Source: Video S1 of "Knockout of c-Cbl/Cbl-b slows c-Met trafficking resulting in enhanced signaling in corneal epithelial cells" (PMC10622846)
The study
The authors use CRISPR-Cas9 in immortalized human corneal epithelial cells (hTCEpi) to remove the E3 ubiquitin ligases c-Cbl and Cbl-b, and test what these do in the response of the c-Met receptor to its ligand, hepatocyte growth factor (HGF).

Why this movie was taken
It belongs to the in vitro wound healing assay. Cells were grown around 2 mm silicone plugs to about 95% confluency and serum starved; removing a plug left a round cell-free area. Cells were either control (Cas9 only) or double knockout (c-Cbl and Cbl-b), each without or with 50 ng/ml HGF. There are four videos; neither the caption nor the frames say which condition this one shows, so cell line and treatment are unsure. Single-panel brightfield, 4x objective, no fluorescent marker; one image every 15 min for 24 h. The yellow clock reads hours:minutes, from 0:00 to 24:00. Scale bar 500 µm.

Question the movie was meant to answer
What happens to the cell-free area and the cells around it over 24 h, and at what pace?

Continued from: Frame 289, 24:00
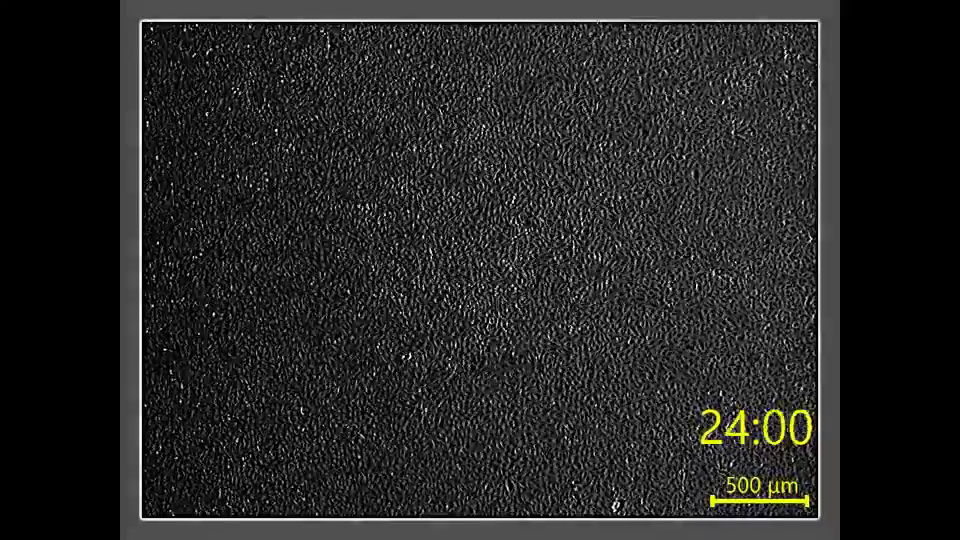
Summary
Corneal epithelial cells respond to open substrate by polarising, loosening from the sheet and crawling in, and the dense population behind then fills the space. The silicone plug left a bare circle about 2.2 mm wide, with rim cells probably little damaged. For about two hours the edge reorganised with almost no advance. Around 2:30 cells began leaving, mostly singly, and within about an hour the whole rim was shedding them. By 6:45 hundreds formed a belt around a nearly empty core of 0.7-0.9 mm. Separate cells moved at about 150-170 µm per hour, mostly inward; the first reached the centre by about 8:00, and opposite sides mixed from then on. The dense population packed in behind them, shrinking the sparse interior to about 1.7 by 1.3 mm at 12:30 and to scattered gaps by 19:15. The last main gap closed by about 23:00. Active crawling explains the early phase; in the later one, crowding and lost directional bias probably slowed net gain. HGF acting through c-Met is known to scatter other epithelial cells (PMC2764384), but signalling was not seen here.

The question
The movie answers clearly for this well: the cell-free area is covered within 24 h, as far as 4x resolves, apart from slits between cells. After a two-hour lag, bare ground falls fastest from 4:00 to 6:45 (about 0.3 mm² per hour), then by about 0.2 mm² per hour until 12:30 and more slowly after that. About 40% is covered by 6:45, 60% by 9:45, 76% by 12:30 and 94% by 17:00. The surrounding cells loosen, elongate and move inward, then end closely packed.

Compared with the paper's other three videos, this well is the second fastest. Half its open area is gone by about 6 h, against about 4.5 h in Video S3, 8.6 h in S2 and 10.8 h in S4; S2 and S4 still have an opening at 24 h. Single cells leave the edge in all four, so scattering is not a sign of HGF by itself; lag and pace are what differ. A review by the Ceresa group reports that c-Cbl/Cbl-b loss prolongs HGF-driven c-Met signalling in corneal epithelial cells and speeds in vitro wound healing about twofold (PMC10706396). This unlabelled well cannot be assigned to a condition from its pace, and each video is only one well.

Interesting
1. Cells begin leaving within about an hour all around the rim after the lag, on the left slightly later than elsewhere. This could reflect a shared clock, such as time for junction loosening or new gene expression, rather than local chance. The lag differs between wells, from roughly 1.5 h in Video S3 to 3.5 h in S4, so something in the conditions may set it. The timing is clear, the cause a guess. Test: add HGF before plug removal, or block transcription or EGFR, and measure the lag.

2. Small holes open and refill within already dense regions (lower right sheet from about 10:00 to 11:30, below the wound around 17:00 to 18:30). Coverage may be a balance of arrivals and departures while cohesion stays low. I am fairly sure of the holes, less of the cause. Test: track labelled nuclei and image E-cadherin, with c-Met inhibited midway.

3. The bare area, over a third of the field, fills without obvious lasting thinning around it. Cells may arrive from beyond the field, spread or divide; I cannot tell which. Test: count nuclei in a wider field, with EdU labelling or a division blocker.

